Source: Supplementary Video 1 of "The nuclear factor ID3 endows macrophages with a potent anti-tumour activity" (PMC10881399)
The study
The authors ask what Kupffer cells (KCs), the resident macrophages of the liver, do in tumour-bearing liver, and what the nuclear factor ID3 contributes, using mouse genetics, tumour grafts and live imaging.

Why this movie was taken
It is the in vivo look at KCs beside tumour cells, in normal (C57BL/6J) mice. KPC-1 mouse pancreatic cancer cells were injected into the portal vein about 2 weeks earlier (the frame label says 13 days). The exposed liver of the anaesthetised mouse was filmed by confocal microscopy. White: injected anti-TIM4 antibody, marking KCs. Magenta: membrane tdTomato (mTdT), marking tumour cells. Green: Casgreen, a caspase-3/7 cleavage reporter for apoptotic or dying cells. Methods give stacks of seven planes, 2.5 µm apart, every 1 min. Single panel; the view changes magnification (scale bar 50 µm in the first frame, 20 µm in the last). The printed clock runs from 0 to about 3 h 54 min; many frames are repeats, and segments may overlap in time. Coloured arrows were added by the authors to follow particular KCs.

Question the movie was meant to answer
How do KCs behave towards neighbouring tumour cells in living liver, and what is the caspase-3/7 state of those tumour cells?

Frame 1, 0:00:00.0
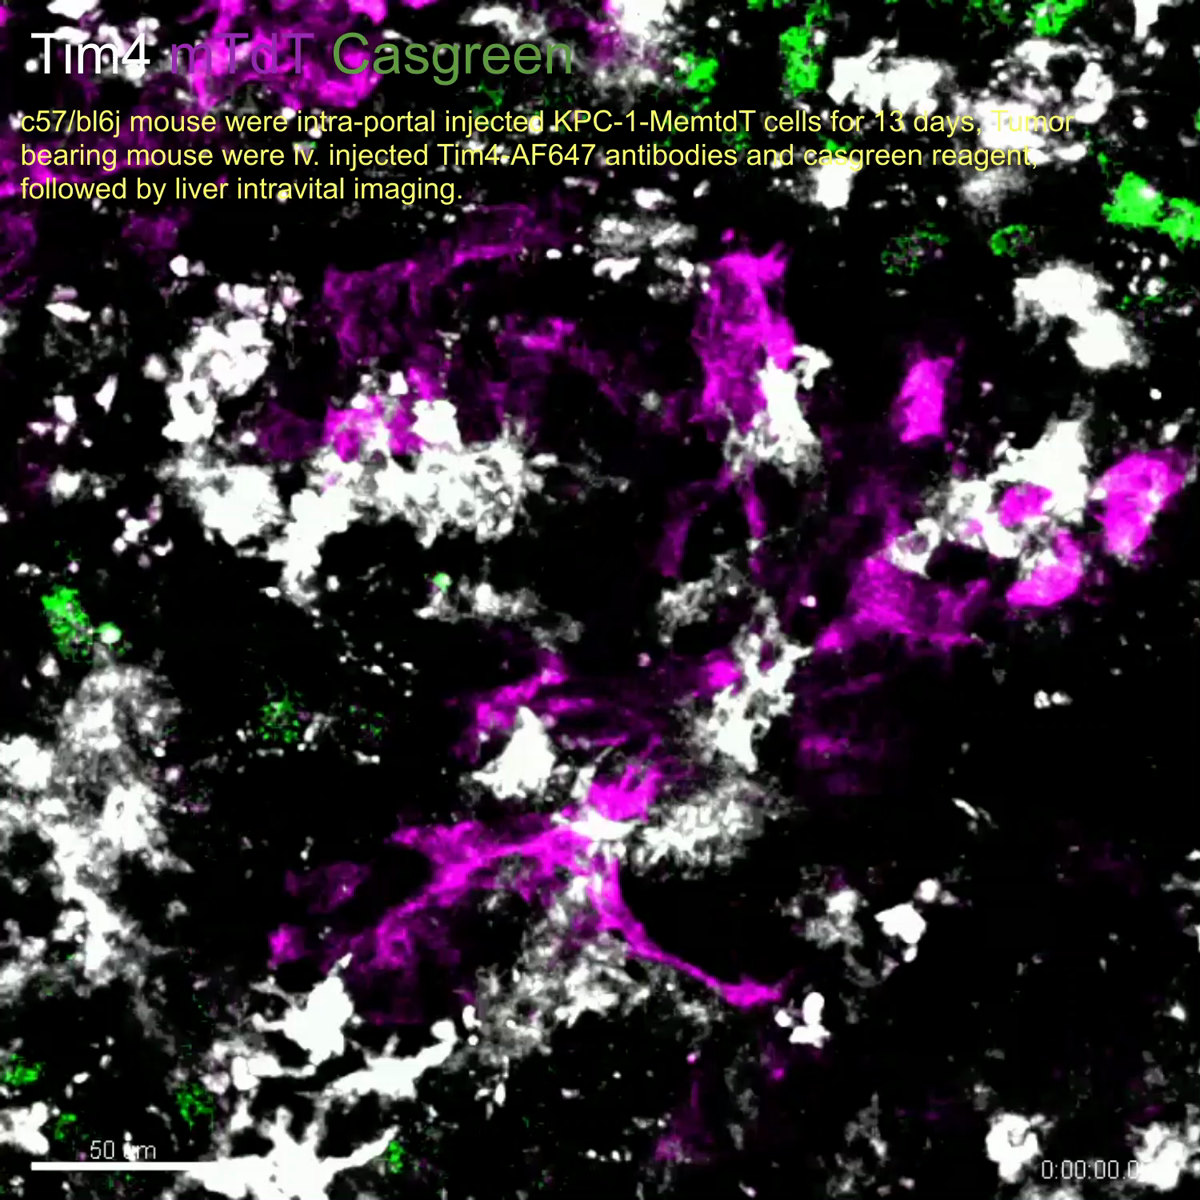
Kupffer cells normally sit inside liver sinusoids, anchored to the endothelium and reaching toward hepatocytes, where they sample portal blood and clear particles and dying cells. TIM4, the surface protein that marks them here, is itself a receptor for phosphatidylserine, the "eat me" lipid exposed on apoptotic cells. Pancreatic cancer cells delivered through the portal vein arrive in this same territory, and membrane tdTomato outlines those that have settled and grown over 13 days. The experiment asks whether Kupffer cells engage these tumour cells, and whether the tumour cells they touch are already dying, as Casgreen would report, or still lack caspase-3/7 activity.

At the start, the two populations are already intermingled. Tumour cells form a loose colony of compact bodies and long, drawn-out processes, with Kupffer cells, many ruffled or clustered, pressed against them. One Kupffer cell group surrounds several tdTomato patches, which could be early engulfment, material already taken up, or simply cells overlapping in depth. Casgreen marks scattered cells mostly away from the colony, and the brightest tumour cells show little or none, so most appear not to be in caspase-driven death. The unlabelled space between is probably largely hepatocytes. A single time point cannot distinguish lasting contact from active attack.

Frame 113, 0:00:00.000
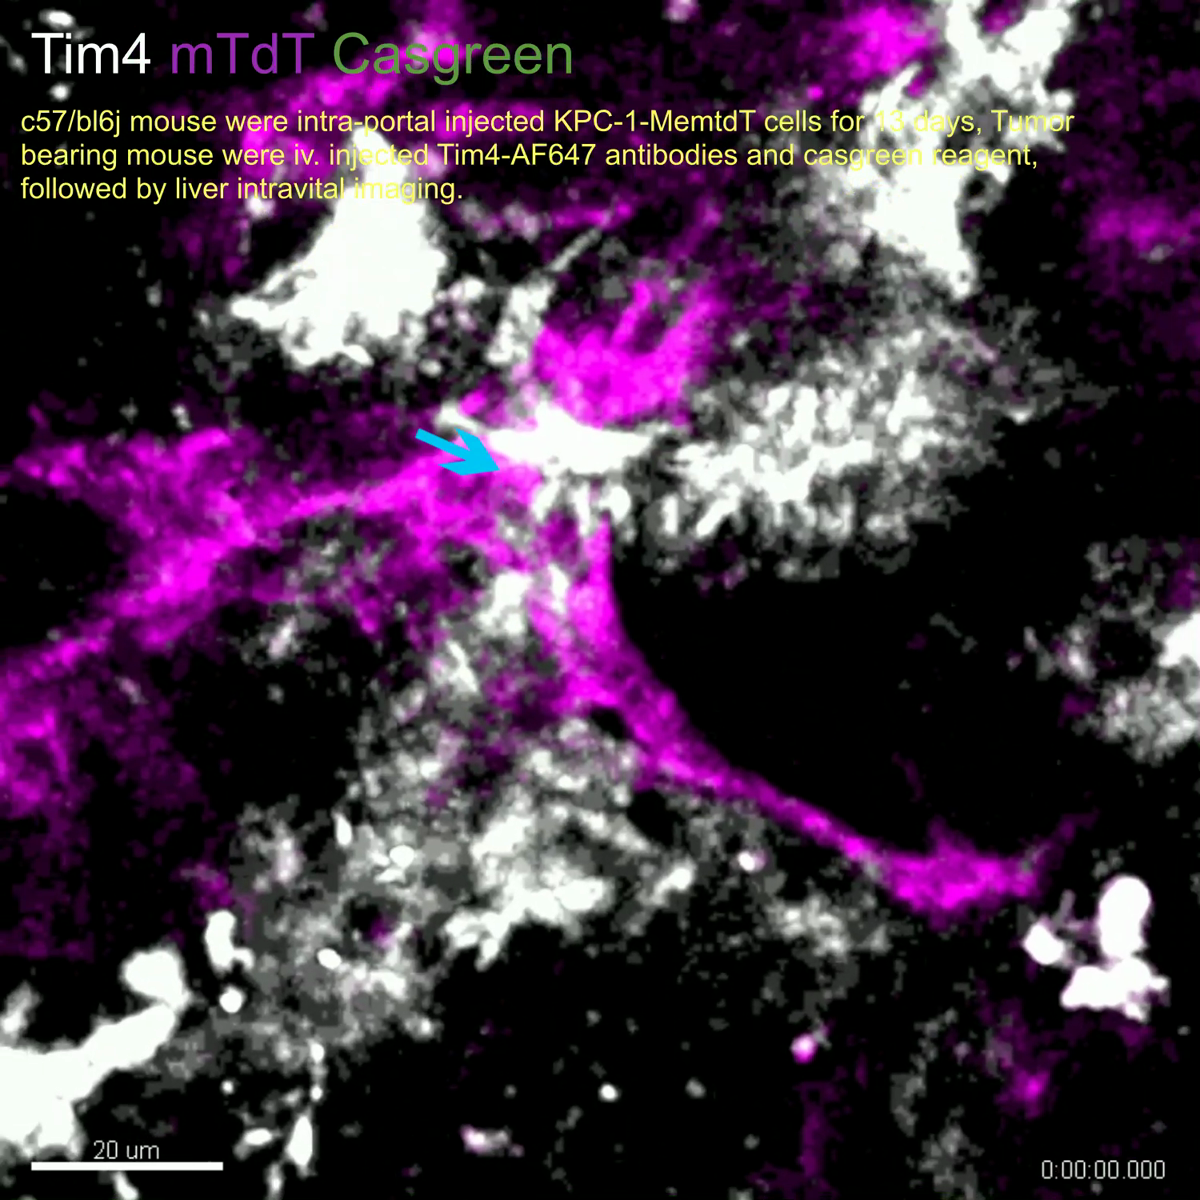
No biological time has passed: the clock is still at zero, and the view has separated the markers and closed in on one contact, so nothing here counts as movement. With TIM4 hidden, some tdTomato patches inside the Kupffer cell group join into larger, curved tumour bodies, so they were partly covered cells rather than separate engulfed pieces. Smaller tdTomato rings and bodies do coincide with other Kupffer cells, which could be ingested tumour membrane, though signal bleed-through or autofluorescence would look similar.

Casgreen alone leaves the followed tumour structure dark while scattered cells in the same field shine, which is good evidence that it lacks comparable caspase-3/7 activity. The authors' Casgreen display is dimmed during this opening and again as the view closes in, until the scattered cells disappear at the same clock time, so their loss is not biological and faint signal in the merged close-ups would not show. The arrowed Kupffer cell lies where a compact tumour body meets the branching processes, with short TIM4-positive projections over or against them. Such close apposition would let it probe tumour membrane, but whether it is holding, sampling or beginning to engulf the cell needs later time points.

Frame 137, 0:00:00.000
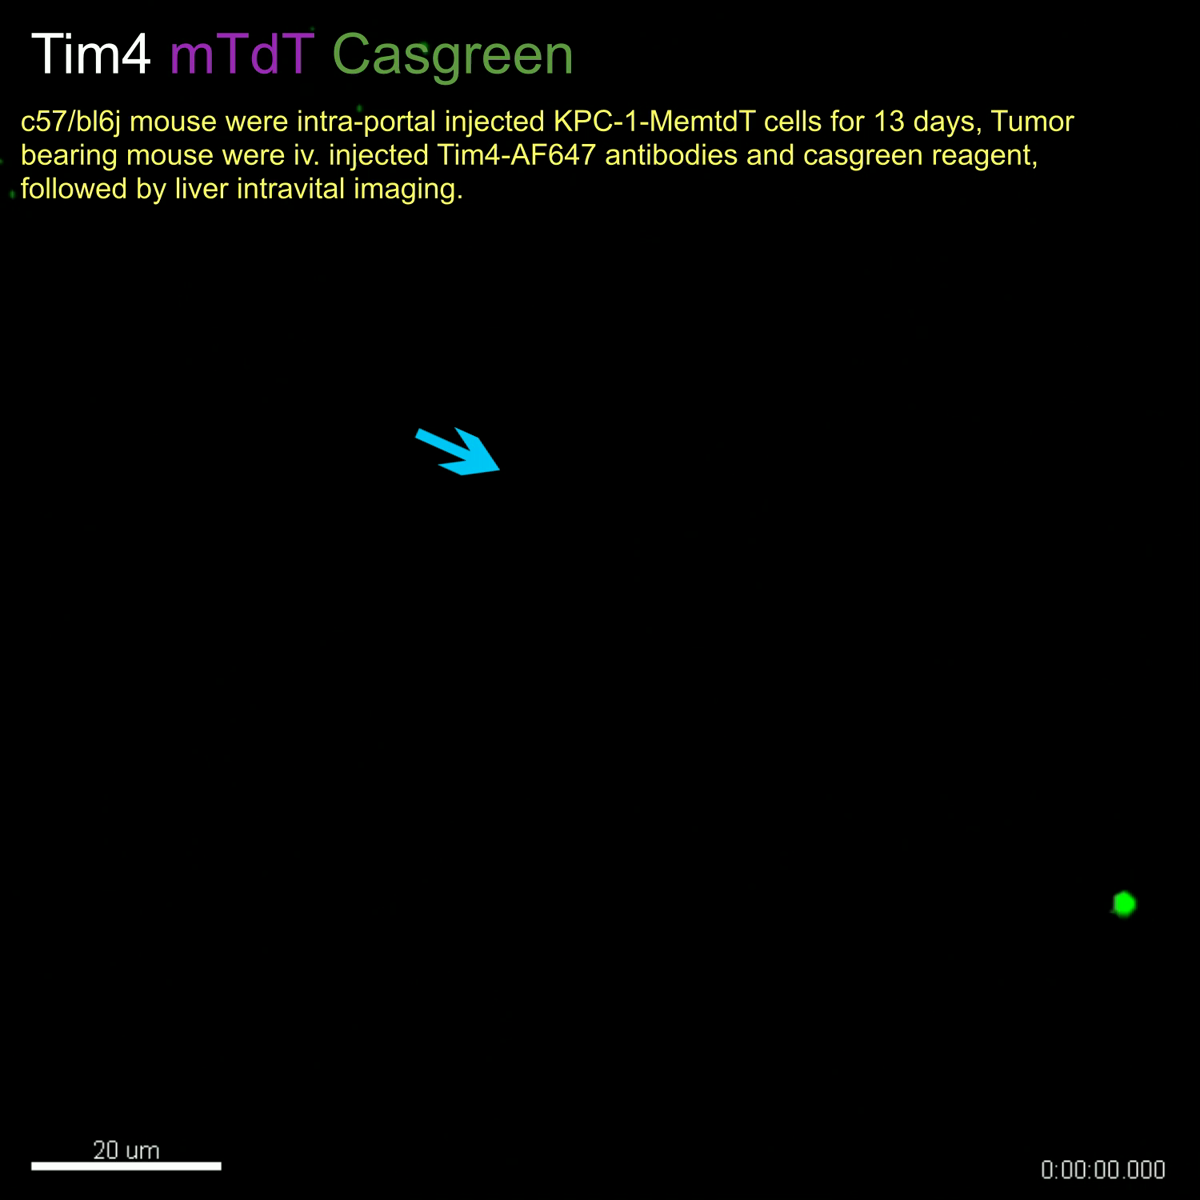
The clock has not moved, so the markers are again being shown one at a time. The tumour structure touched by the arrowed Kupffer cell has no detectable caspase-3/7 activity. With TIM4 hidden, tdTomato runs unbroken beneath that Kupffer cell, linking the compact body to the branches. The macrophage is therefore draped over one continuous tumour structure, either a single branched cell or several tightly joined ones. Casgreen alone is dark along all of it, so the contact is not accompanied by detectable executioner caspase activity, although poor dye access or non-caspase death would also look dark.

The one clear Casgreen body, about 3 µm wide, lies beyond the tip of the long process, in a rounded cluster also positive for TIM4 and tdTomato. It is probably an apoptotic fragment held or ingested by a Kupffer cell, but autofluorescence could brighten all three channels. A compact, TIM4-bright Kupffer cell near the contact also has small, elongated tdTomato bodies within its outline. It may already carry ingested tumour membrane, though autofluorescent lysosomes or material at another depth are possible. Nothing here yet shows engulfment at the arrow.

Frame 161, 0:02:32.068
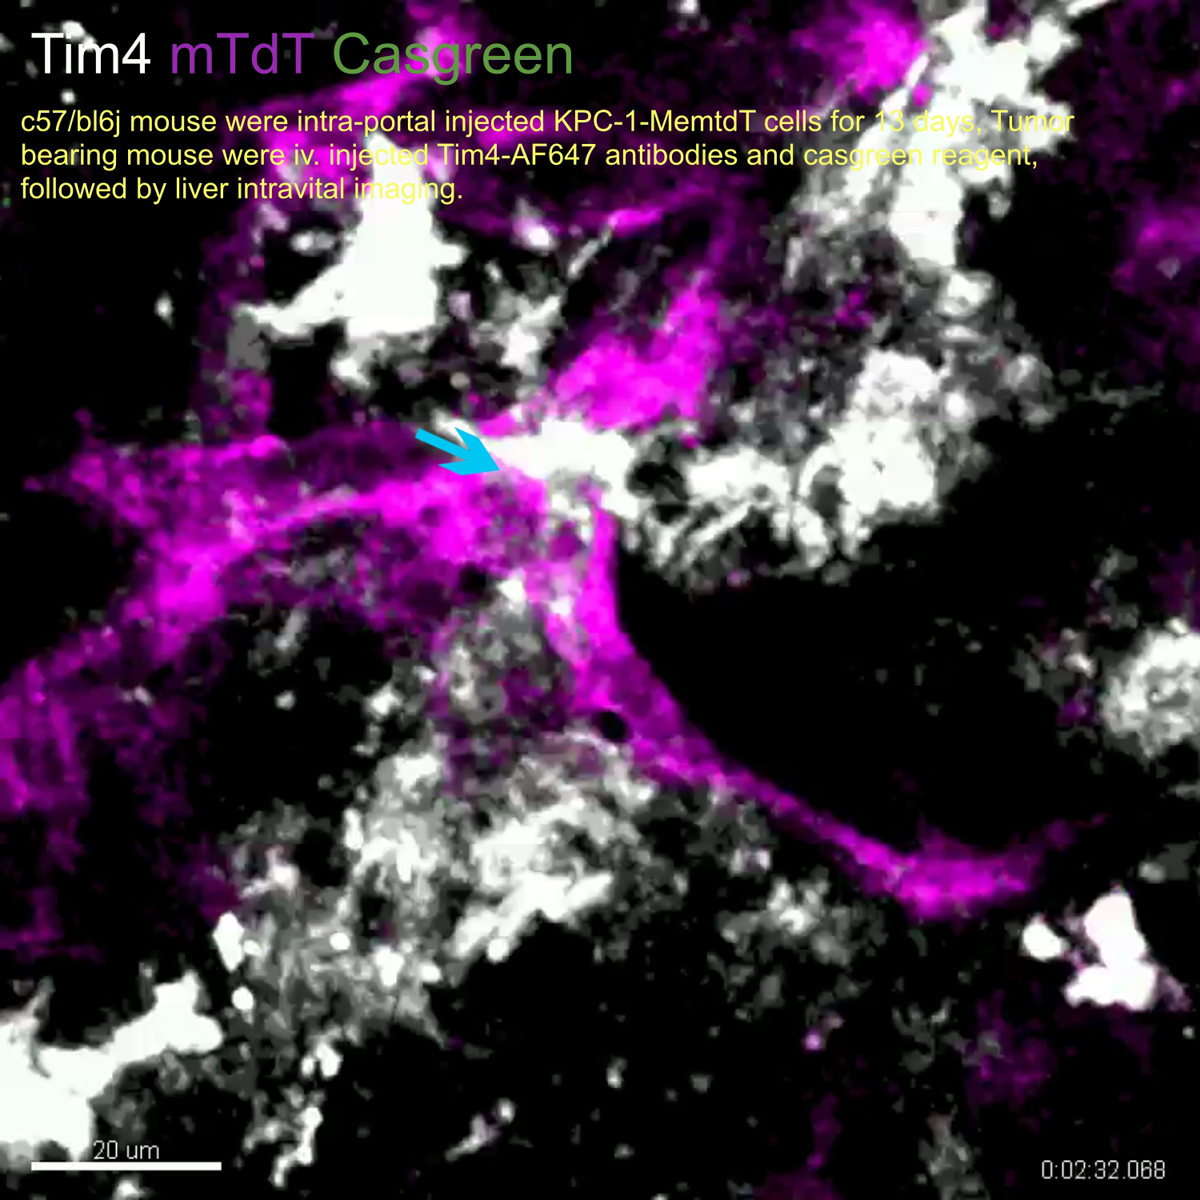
The arrowed Kupffer cell is in close contact with the tumour structure about two and a half minutes into the recording, and that structure is still intact. Its dense TIM4-positive body lies across the base of the compact tumour part, with fainter TIM4 signal continuing over the neighbouring tumour stem. The tdTomato-labelled branches run on without breaks or rounded fragments, and no Casgreen signal is evident along their exposed membrane. Where TIM4 saturates the merged view, including around the earlier Casgreen-positive body, weak caspase signal could be masked.

Such broad contact would suit receptor-based probing or anchoring, probably with actin-driven projections, but it is not yet engulfment. Round dark spaces a few micrometres across beside and within the adjoining TIM4-positive mass contain no clear tdTomato, so they could be vacuoles, nuclei or gaps between processes rather than tumour-filled phagosomes. Compared with the merged view at time zero, the arrowed Kupffer cell has held its place, while its ruffled neighbour has rearranged its projections around new dark gaps. The macrophages are therefore remodelling their surface within minutes without leaving their posts.

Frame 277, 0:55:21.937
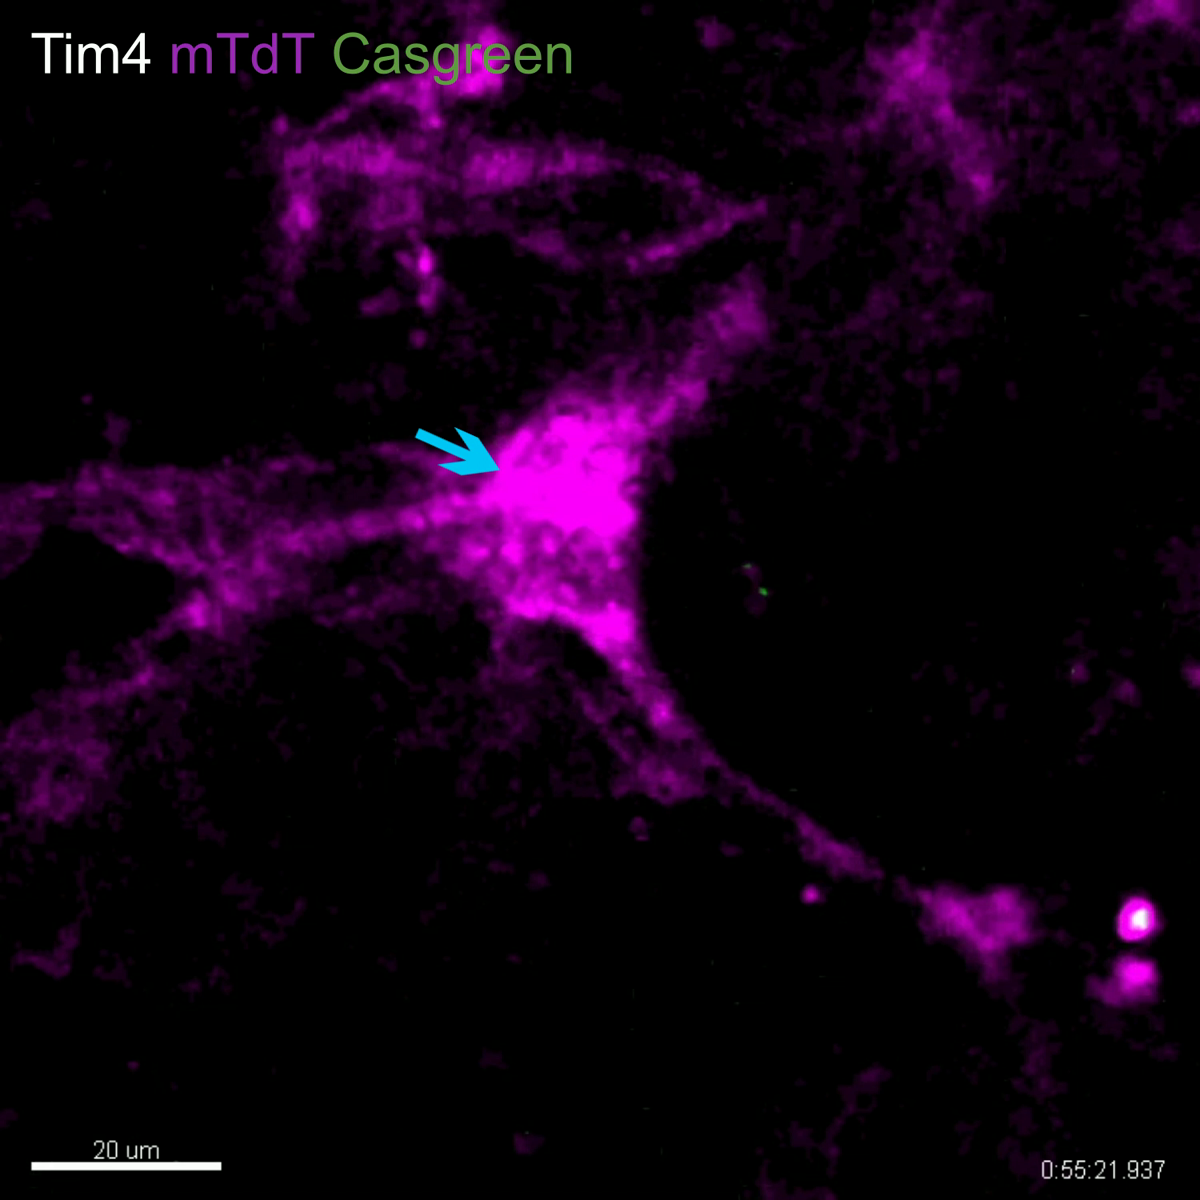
The arrowed Kupffer cell keeps its contact for nearly an hour, while the tumour structure beneath it changes shape without detectable caspase-3/7 activation. Its TIM4-positive body, first a broad bar across the tumour base, has become a narrower crescent over the shoulder of the tumour body. Neighbouring Kupffer cells have drawn back from the tumour stem, leaving this one as the main close contact.

Between about 0:49 and 0:55, tdTomato gathers into a rounded body under the arrow, while the long process thins almost to a break near its tip. The tumour cell is probably contracting its processes toward its body through actomyosin, perhaps in response to macrophage contact, though a focus shift could contribute. The further fading of all the branches at the very end is a display change: the clock stands still while tdTomato alone is turned down by more than a quarter. With TIM4 hidden, the body shows no Casgreen and remains joined to its branches, so full engulfment is not evident.

Beyond the process tip, a small tdTomato-positive body retains a Casgreen-bright core where TIM4 also labels, consistent with slow handling of an apoptotic fragment.

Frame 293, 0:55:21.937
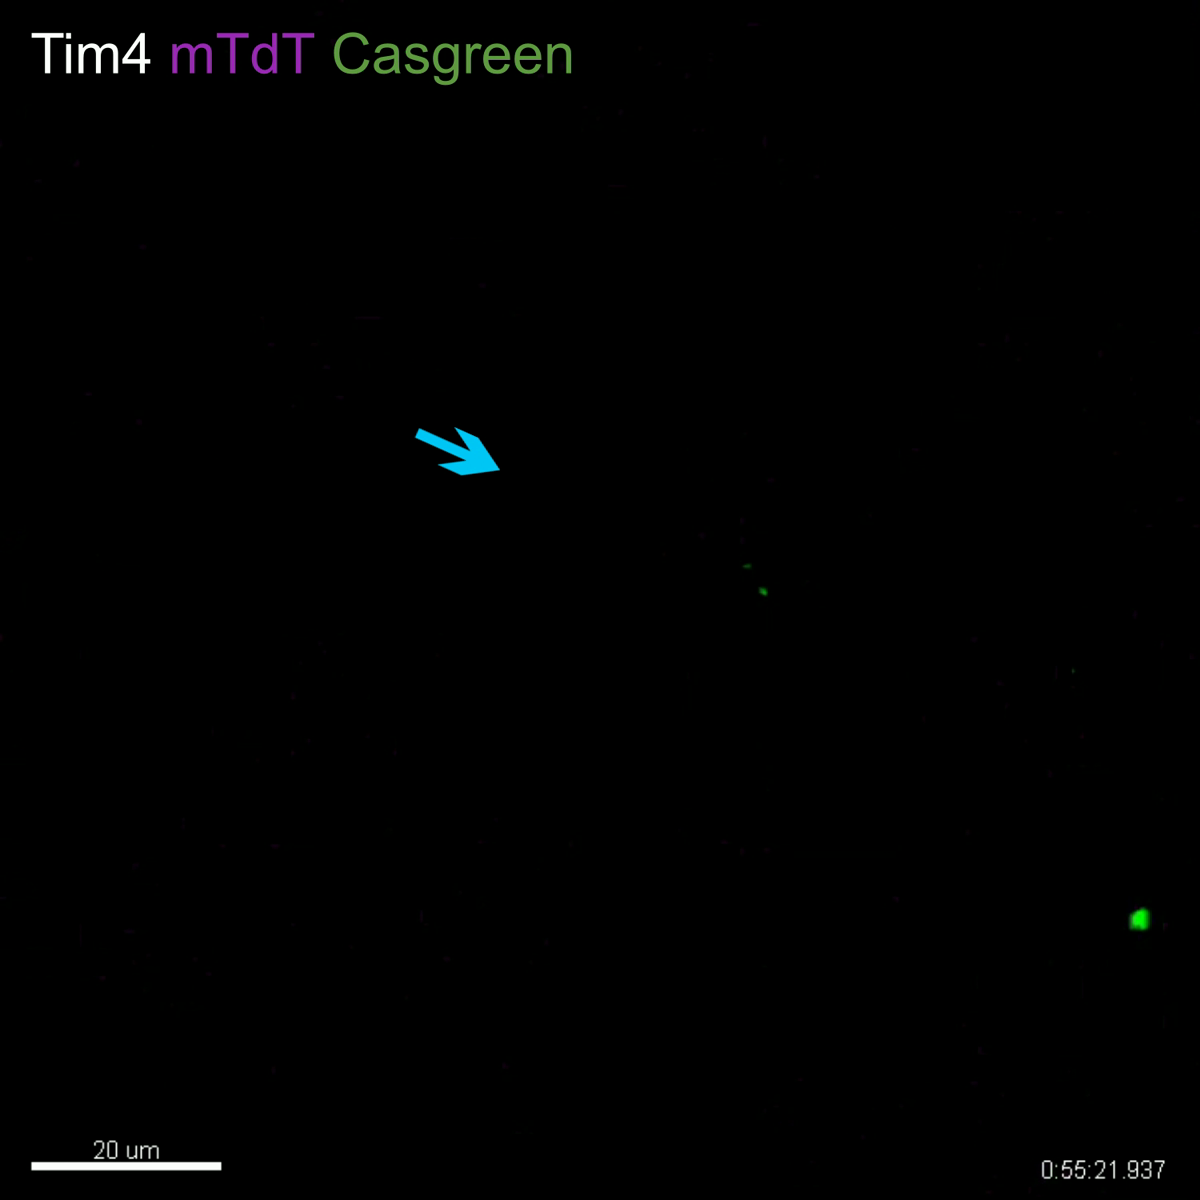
The clock has not advanced, so this Casgreen-only view tests the tumour cell's state at the end of its apparent contraction. The cell under the arrowed Kupffer cell has gathered into a rounded body with no detectable caspase-3/7 activity: its body, branches and thinned process are all dark, even after strong brightening. In apoptosis, caspase cleavage of ROCK1 drives forceful contraction through myosin [PMC8087448], so the dark cell favours caspase-independent contraction, although early activation below the display threshold remains possible.

The fragment beyond the process tip is still Casgreen-bright, so the reporter can be detected in this field. Its signal occupies only about 2–2.5 µm inside a wider tdTomato-positive body, which fits an apoptotic remnant of tumour origin, though autofluorescence is not excluded. Two puncta less than 1 µm across lie away from the contacted cell, probably debris or autofluorescent granules. Contact has therefore lasted nearly an hour without visible executioner caspase activation in this target.

